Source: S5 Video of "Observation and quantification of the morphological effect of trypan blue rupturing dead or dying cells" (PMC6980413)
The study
The authors use bright field image cytometers to film and count immune cells (Jurkat cells, mouse splenocytes, human PBMCs) as they are stained with viability dyes, to learn how the staining procedure bears on viability counts.

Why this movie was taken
It extends the Jurkat cell recordings to primary human cells. Frozen PBMCs were thawed, kept overnight at 37°C, then stored at room temperature; the age of this sample and the dye concentration are not clearly stated. In the filming set-up described for Jurkat cells, cells fill a counting chamber and dye is placed on its open inlet hole to diffuse in. Single-panel bright field, colour camera, Cellometer AutoM10, 10X objective; no fluorescence. Blue is trypan blue, which intact live cells exclude and membrane-compromised cells take up. The red circle and the enlarged inset at right were added by the authors to mark chosen cells. The printed clock runs from 00:00:00 to 00:02:09 (about 2 min, sped up to about 25 s). No scale bar. The central bright patch is not explained.

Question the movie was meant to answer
What, if anything, happens to the appearance of PBMCs when trypan blue reaches them, and when?

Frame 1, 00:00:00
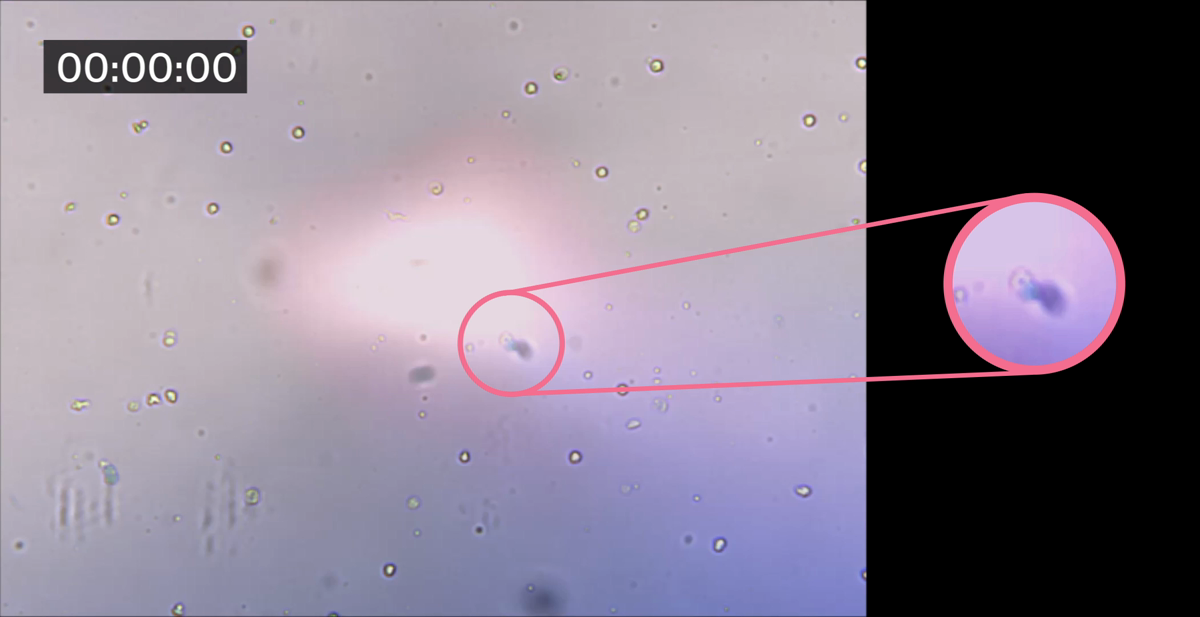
Human PBMCs, mainly lymphocytes with some monocytes, lie in a thin counting chamber as trypan blue spreads among them. An intact plasma membrane keeps out this large, negatively charged dye. When a membrane fails, the dye enters and binds intracellular proteins [PMC11352400], so the dead cell darkens. Freezing, thawing and storage injure some cells, so this sample probably mixes intact cells with others whose membranes already leak. The experiment asks whether compromised cells simply take up stain and persist as countable objects, or change further once dye arrives. If they disappeared, a viability count would miss them.

The dye has already entered: the medium is dye-rich toward the lower right and nearly dye-free toward the upper left, so cells are meeting it at different times. Most cells are still compact, with bright refractile centres and no obvious stain, including several within the dyed medium, which fits membranes that exclude it. Being unstained in the dye-free region says nothing yet about viability. Two targets already hold more dye than the medium around them, so their membranes probably leak: a pale bluish cell or touching pair near the lower-left edge, and, in the marked area, a small faint stained spot beside a pale, thin-rimmed body. The diffuse dark smear touching that spot resembles other blurred smudges in the field and is probably dirt in the light path, not cell contents. The overexposed central patch hides cell contrast there.

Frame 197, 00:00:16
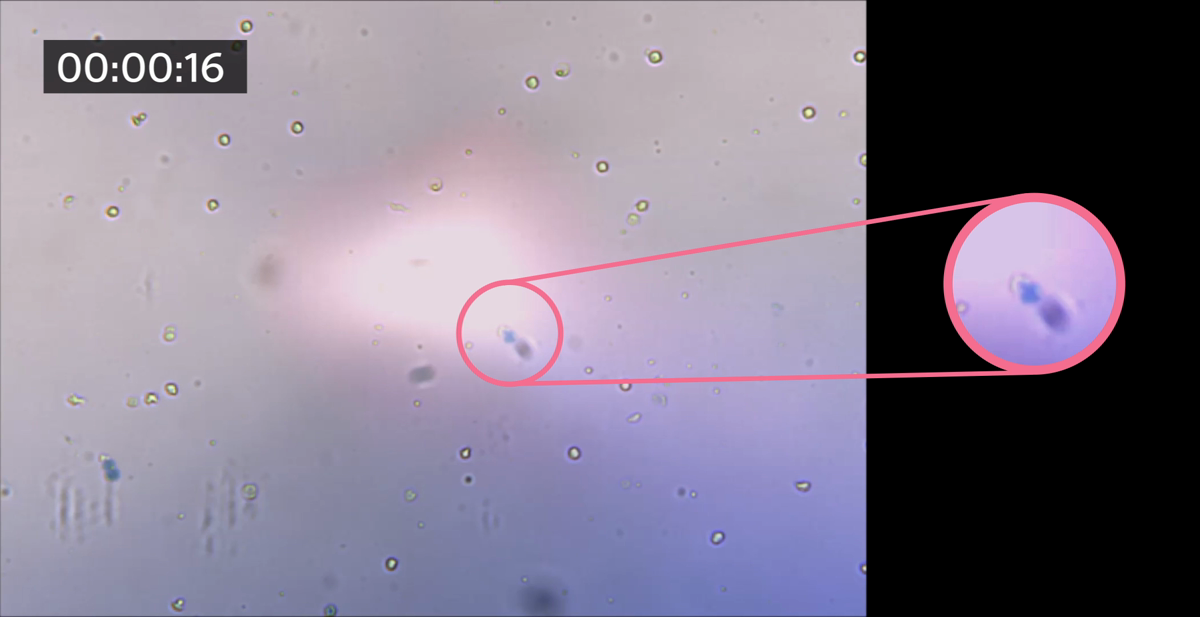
Two membrane-compromised targets are taking up trypan blue over these 16 seconds, while most PBMCs still exclude it. Near the lower-left edge, the pale bluish cell or touching pair darkens steadily into two dense lobes: its stain above the surrounding medium rises about 2.5-fold, although that medium is only lightly tinted. In the marked area, the faintly stained spot beside the pale, thin-rimmed body deepens into a distinct, compact patch. Stain denser than the medium fits dye crossing a leaky membrane and being retained on intracellular proteins; the steady deepening suggests continued entry and binding. The pair's outline already grows by roughly a quarter as it stains, so swelling may begin during uptake, although a darker object is also easier to outline. Whether the marked patch is part of the rimmed body, cytoplasm leaving it or an adjoining cell is unresolved.

Compact, refractile cells within the dyed region remain unstained, so contact with dye alone has not visibly changed them. One small bright cell at the left, in medium still nearly free of dye, is different: it dims, and a pale lobe opens beside its bright spot. It may be losing density or only turning over.

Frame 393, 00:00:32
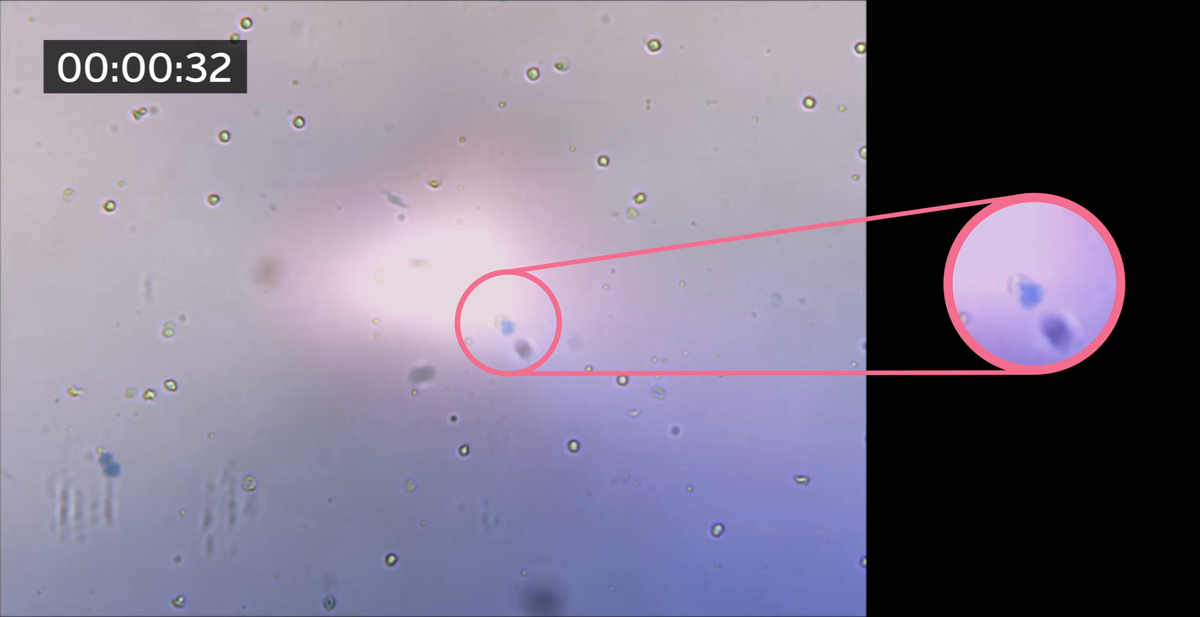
The compromised cells now seem to be loosening as well as staining. In the lower-left pair, the dense, sharply outlined stain of 16 seconds ago has become two broader, smoother and slightly paler lobes. In the marked area the blue patch widens a little beside the pale, thin-rimmed body, without a sudden burst. Dye entry through a failed membrane followed by swelling, or by stained protein spreading outward, would look like this. A small focus shift could contribute, but nearby cells stay crisp.

A third target, an elongated, irregular body at the upper edge of the bright patch, darkens gradually, mostly in the second half of the interval. Its shape suggests a damaged cell or debris binding dye, although the medium around it is only weakly tinted.

Compact, refractile PBMCs remain unstained and keep their outlines, even in the dye-rich region, so these changes are still confined to a few targets. None of the stained objects has disappeared.

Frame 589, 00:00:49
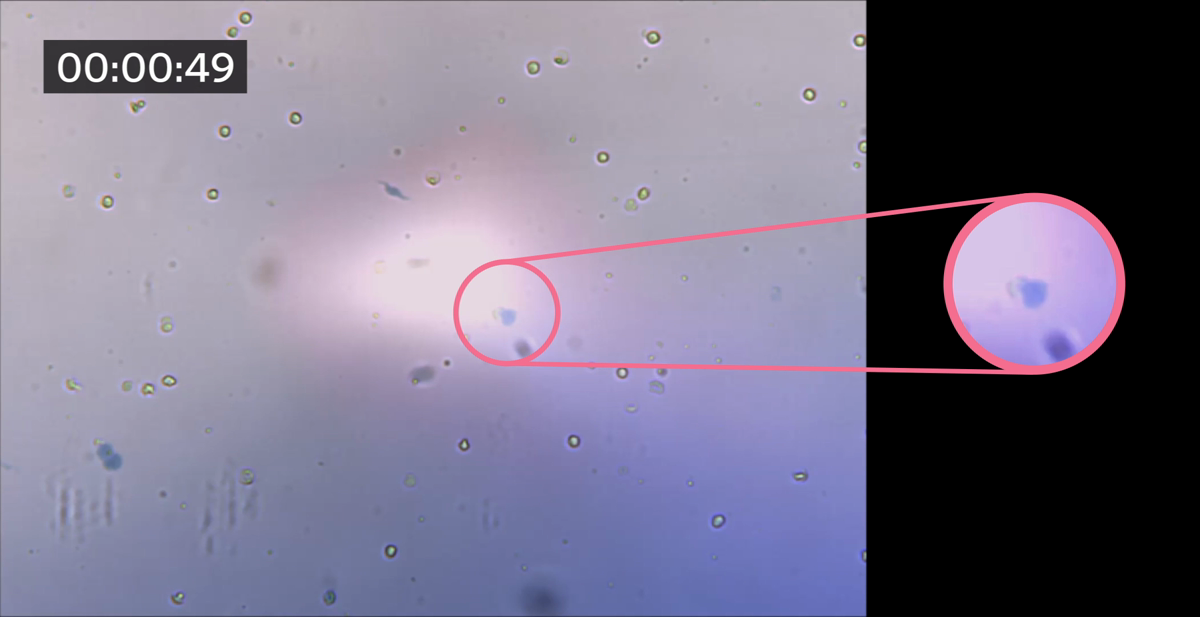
The marked compromised target is following the course the lower-left pair took earlier: after concentrating dye, it spreads out. Its compact, irregular patch grows by more than a third in area over these 17 seconds and becomes rounder and paler, still against the pale, thin-rimmed body. The change is gradual, with no visible burst. Its total stain above the medium stays about the same, so the same bound dye is being spread over a larger area rather than lost. A membrane too damaged to hold its shape is probably letting stained protein and cytoplasm swell or ooze outward; flattening or a slight focus change could contribute.

The lower-left pair also goes on broadening, by about a seventh, with its total stain unchanged. The elongated body beside the bright patch is at an earlier stage: its stain roughly doubles while it keeps its angular, tailed shape. A fourth target now joins. The small cell at the left, once bright and refractile, has faded to a dull two-lobed body and begins to darken. Its earlier brightness shows that a refractile look before dye arrives does not guarantee an intact membrane.

Most compact, refractile PBMCs drift slowly but stay unstained and sharply outlined. The spreading therefore follows staining in damaged targets, rather than being a general response to dye contact.

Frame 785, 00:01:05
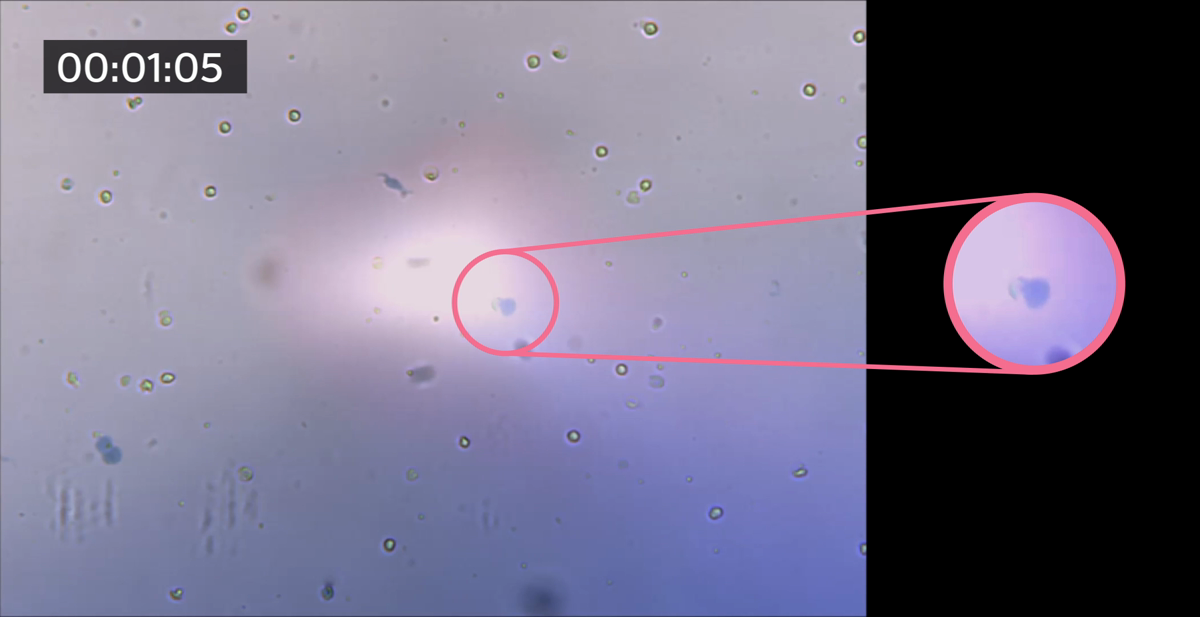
Spreading has slowed in the two earliest compromised targets, while two later ones are still taking up dye. Over these 16 seconds the marked patch widens by less than a tenth and becomes slightly smoother and rounder against its pale, thin-rimmed neighbour. The lower-left pair keeps its size as two soft lobes. Both hold their total stain, so material that has spread is not dispersing; residual membrane, cytoskeleton or cross-bound protein probably still restrains it.

The elongated body beside the bright patch gains only a little more stain but covers about a quarter more area, so its densest part has stopped darkening and started to pale. It is probably passing from uptake to spreading, though it keeps its tailed shape. The small cell at the left continues to darken in medium that is only lightly tinted, which fits a leaky membrane meeting dye late because it lies far from the source.

A faint, rimmed body well to the right of the marked cell changes shape a little, from a filled oval toward an incomplete rim, but its weak tint does not clearly fall. It gives no good evidence of a cell emptying.

Refractile PBMCs, including those in dye-rich medium, continue to exclude dye.

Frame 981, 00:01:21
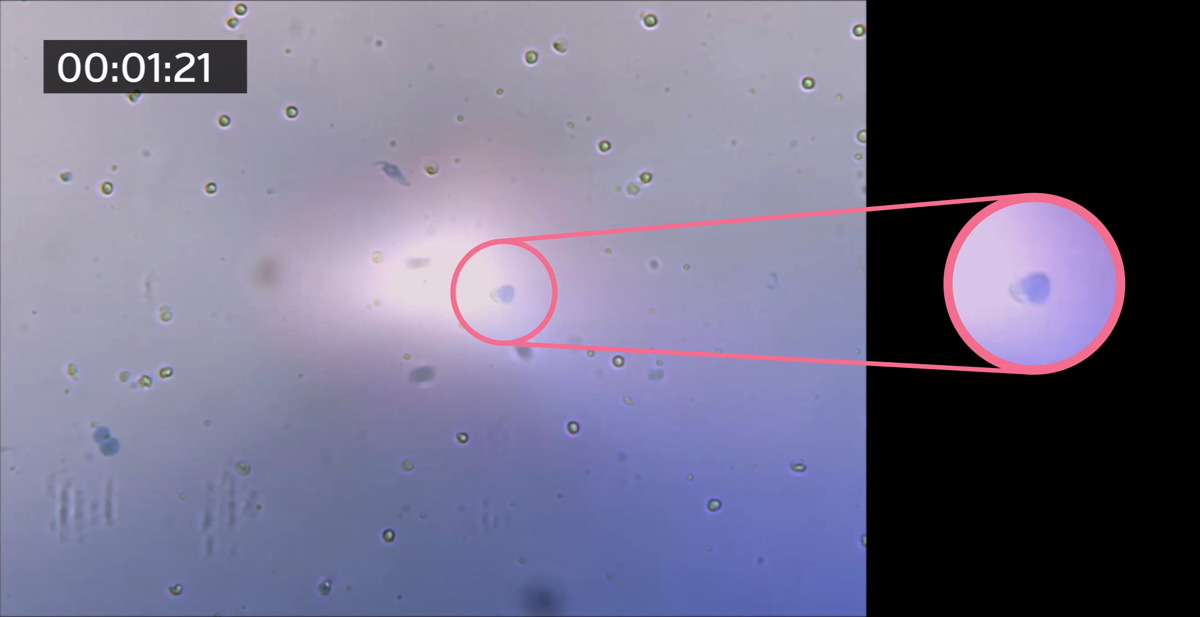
The elongated body beside the bright patch is now spreading as the earlier targets did. Over these 16 seconds it covers about a fifth more area, thickens across its middle and loses internal detail, while its total stain does not fall. Its paling is therefore dilution of bound dye over a larger area, not leaching of stained protein. It keeps its tapered outline, so whatever holds its shape has yielded only partly.

The marked patch becomes a little smoother and rounder against its pale neighbour. It also looks fainter, but its stain relative to the surroundings is unchanged in total. The lower-left pair broadens by about a tenth, again without losing dye, and its two lobes stay joined.

The small cell at the left behaves differently. It reaches full stain and draws into a compact, dark body instead of spreading. Its proteins may be more condensed or better cross-linked, or it may be a cell fragment with little content to swell. The faint rimmed body to the right remains a broken outline with no clear change in tint.

Refractile PBMCs still exclude dye, even in the dye-rich medium.

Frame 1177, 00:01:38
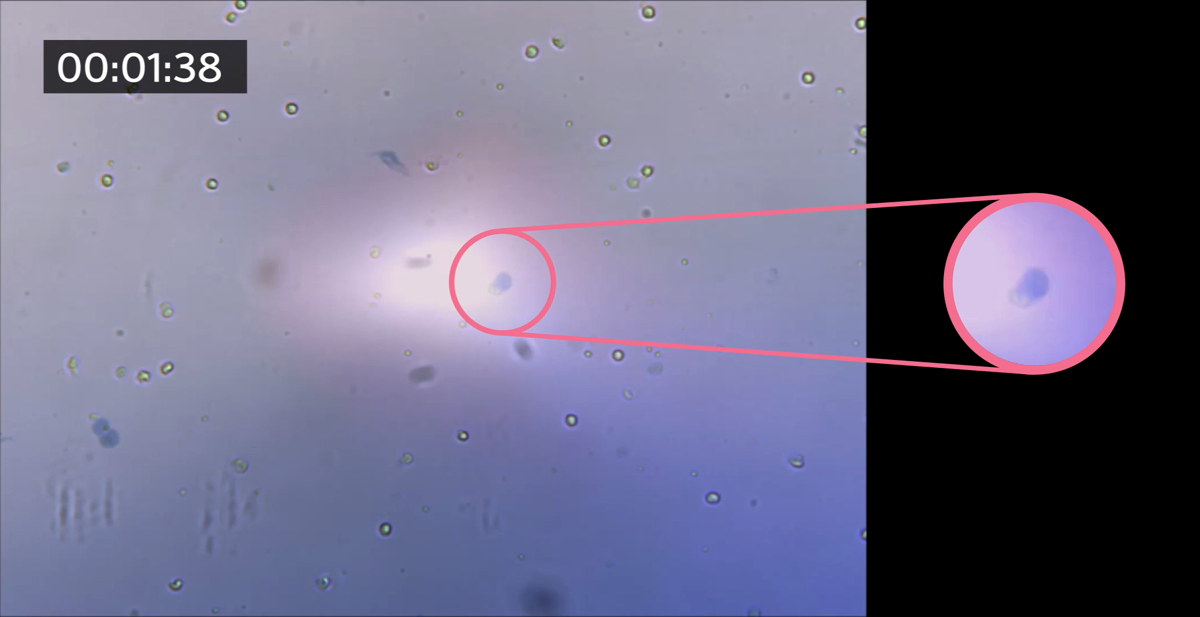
The damaged targets continue to soften without bursting. The elongated body beside the bright patch thickens by about a fifth across its middle, and its edges blur while its total stain stays roughly constant, so its bound dye is still loosening outward rather than escaping. The lower-left pair changes little and remains countable as two stained lobes. The small stained cell at the left keeps its compact size and its dye.

The marked stained patch stays smooth and round while its pale, thin-rimmed neighbour swings from beside it to partly beneath it in the image. Because they turn and drift as a unit, they are probably attached, perhaps as two parts of one dead cell, such as a stained nucleus or protein mass and an emptied membrane bleb. Two adhering cells remain possible.

The marked and elongated bodies drift about twice as far as most refractile PBMCs. This is not a new result of their softening: they have moved faster since the start, the elongated body even before it took visible dye. They may simply ride higher in the flow, farther from the slow layer along the chamber floor. That height could also add some blur. Refractile PBMCs still exclude dye.

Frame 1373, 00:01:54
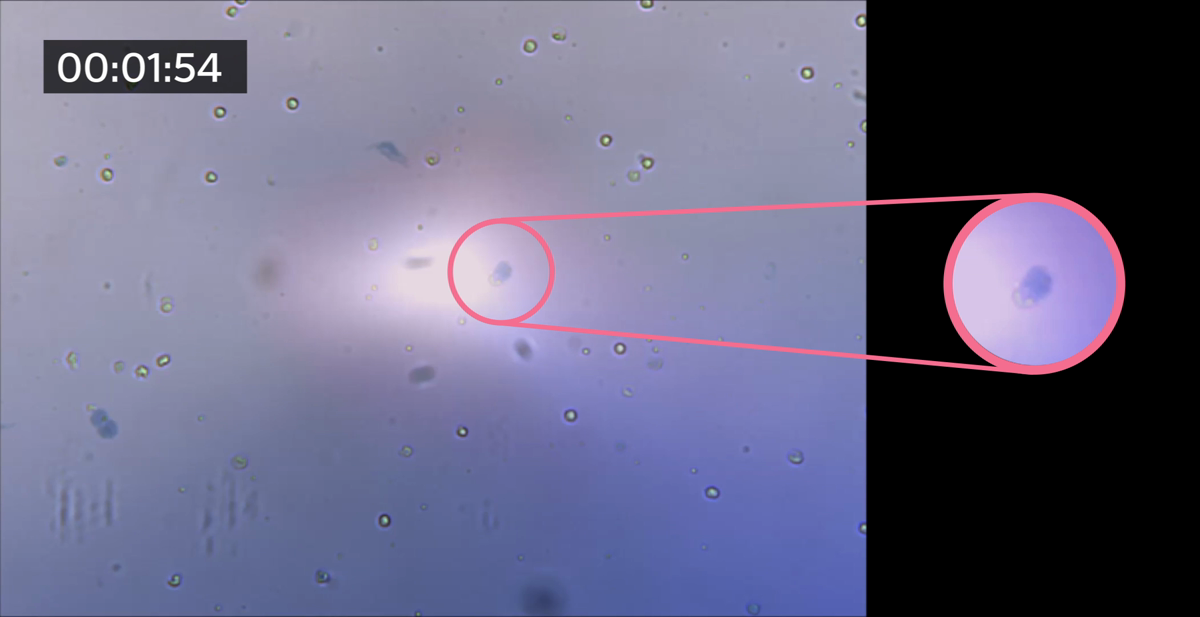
The stained remnants are holding together rather than breaking up, and little has changed in these 16 seconds. In the marked pair, the pale body's thin rim gradually becomes distinct again beside the stained patch, which regains some internal texture. Detail that returns points to a tilt or a change of height through the focal plane. A pale rim left on one side of a spread, stained mass would look like this: in the study's 10X recording of Jurkat cells, a single cell turns into a stained, diffuse blob with a pale crescent attached. That favours one dead cell here, though two adhering cells remain possible.

The elongated body widens slightly but keeps its tapered, tailed shape and its total stain, and the lower-left pair keeps its two lobes. All three drift farther than most refractile PBMCs, but some refractile cells elsewhere move nearly as fast as the pair, so speed alone does not mark a cell as leaky. The small stained cell at the left stays compact.

Refractile PBMCs still exclude dye, even where it is most concentrated. The faint rimmed body to the right pales a little, near the limit of what its contrast allows, and its outline persists; it is at most a hint of a cell fading from the count.

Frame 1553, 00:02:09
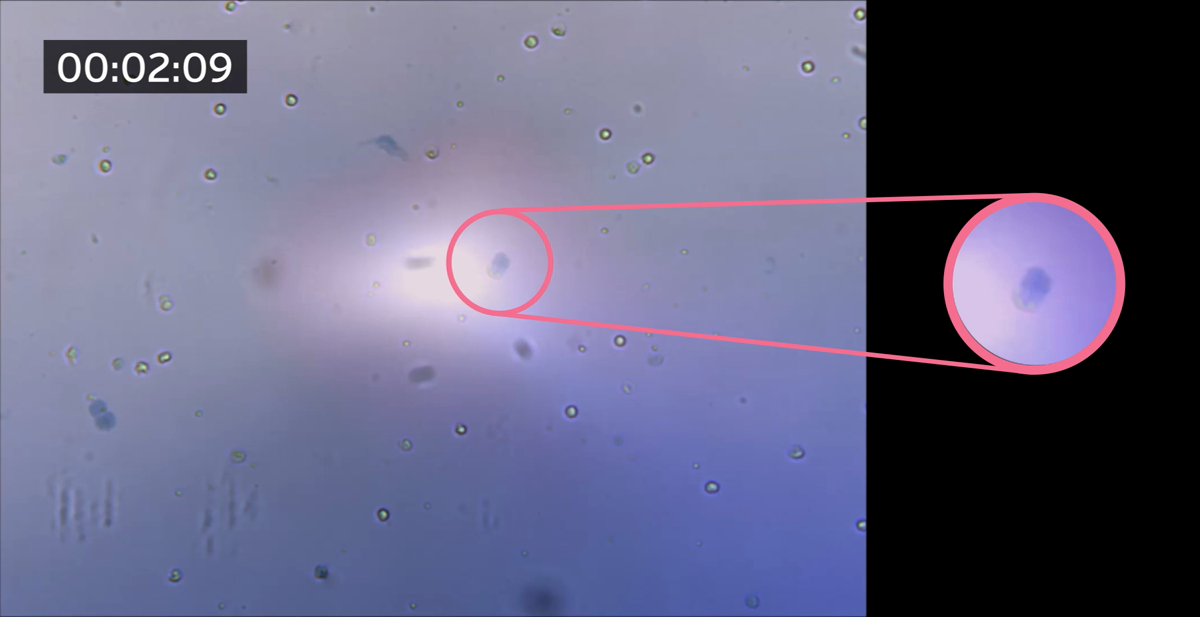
The stained remnants hold together to the end of the recording, with little new change over these 15 seconds. In the marked pair, the thin rim of the pale body fades again and tucks closer to the stained patch. Detail that comes and goes as the pair drifts points to tilt or height, not renewed loss of contents. The lower-left pair keeps its two stained lobes, the elongated body keeps its tail, and the small stained cell at the left keeps its size.

A small unstained particle among the cells at left drifts at least five times as far as the nearby refractile PBMCs, so fast drift reflects height in the flow rather than staining.

Over about two minutes, then, the marked patch and the lower-left pair each came to cover about twice the area they had when first densely stained, while their total bound dye stayed nearly constant. Their paling is spreading, probably as weakened membranes let stained protein swell outward, and not loss of dye. The elongated body followed later; the small left cell stained without spreading. None of the four burst or vanished. Most refractile PBMCs still exclude dye and keep their bright centres, so brief exposure has not visibly breached intact membranes.

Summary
Trypan blue sorts PBMCs by membrane integrity: intact plasma membranes exclude it, while leaky cells admit it and hold it on intracellular proteins. Dye was already spreading from the lower right at 00:00:00, and the medium became more tinted throughout. By 00:00:16 the marked target and a lower-left cell or pair had concentrated stain. Both then broadened and paled, quickly until about 00:00:49 and slowly afterwards, ending at about twice their area at 00:00:16. The pair's total bound dye levelled off by about 00:00:30 and the marked patch's hardly changed, so this is stained material swelling or oozing outward, not dye loss. An elongated body beside the bright patch stained mainly between 00:00:20 and 00:01:05 and then spread in the same way. A small cell at the left, bright and refractile at first, dimmed and stained between about 00:00:33 and 00:01:20 but stayed compact. All four remained visible at 00:02:09, without bursting. Most compact, refractile PBMCs stayed unstained, including those in dye-rich medium.

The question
The movie answers this partly. Leaky PBMCs visibly changed: they stained, and three of four targets then became broader, smoother and paler. Frames 00:00:16, 00:00:49 and 00:02:09 show this best for the marked target and lower-left pair. Most refractile cells kept their appearance through 00:02:09. Delay after dye contact is uncertain because dye was already present and arrived unevenly. Only a few targets changed, some may be debris, and focus contributes to softening. Nothing here shows that dye caused the spreading. The study's companion Jurkat recordings help: heat-killed cells took up several times more stain with little change in area, so stain binding alone need not spread a cell, and cells in propidium iodide showed no comparable diffuse swelling. Matching PBMC controls are missing. Nor does this movie establish cell loss: the stained targets persist, though paler, and one faint rimmed body at right fades only slightly.

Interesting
1. The marked stained patch and its pale, thin-rimmed neighbour turn and drift as a unit. They may be one dead cell, its stained contents swollen out beside a pale remnant, or two adhering cells. A single Jurkat cell in a companion recording becomes just such a blob with a pale crescent, which favours one cell; identity is still uncertain. Membrane and DNA labels with optical sectioning would distinguish them.

2. The targets stain at different times in only lightly tinted medium, and the small left cell stains without spreading. Intracellular binding probably concentrates the dye, while timing could reflect local arrival or extent of membrane damage, and spreading could depend on how firmly the proteins are held. Concentration is fairly secure; the causes are guesses. Uniform rapid mixing at several dye doses, with a second impermeant dye and a mild fixative, would test them.

3. Three stained targets drift farther than most refractile PBMCs. Lost contents could make remnants lighter, but the elongated body already moved about twice as far as its neighbour before it stained, and an unstained particle moves faster still. Height in the flow is the likelier cause; a density change is unproven. Tracking cells in three dimensions and density-gradient separation would test this.

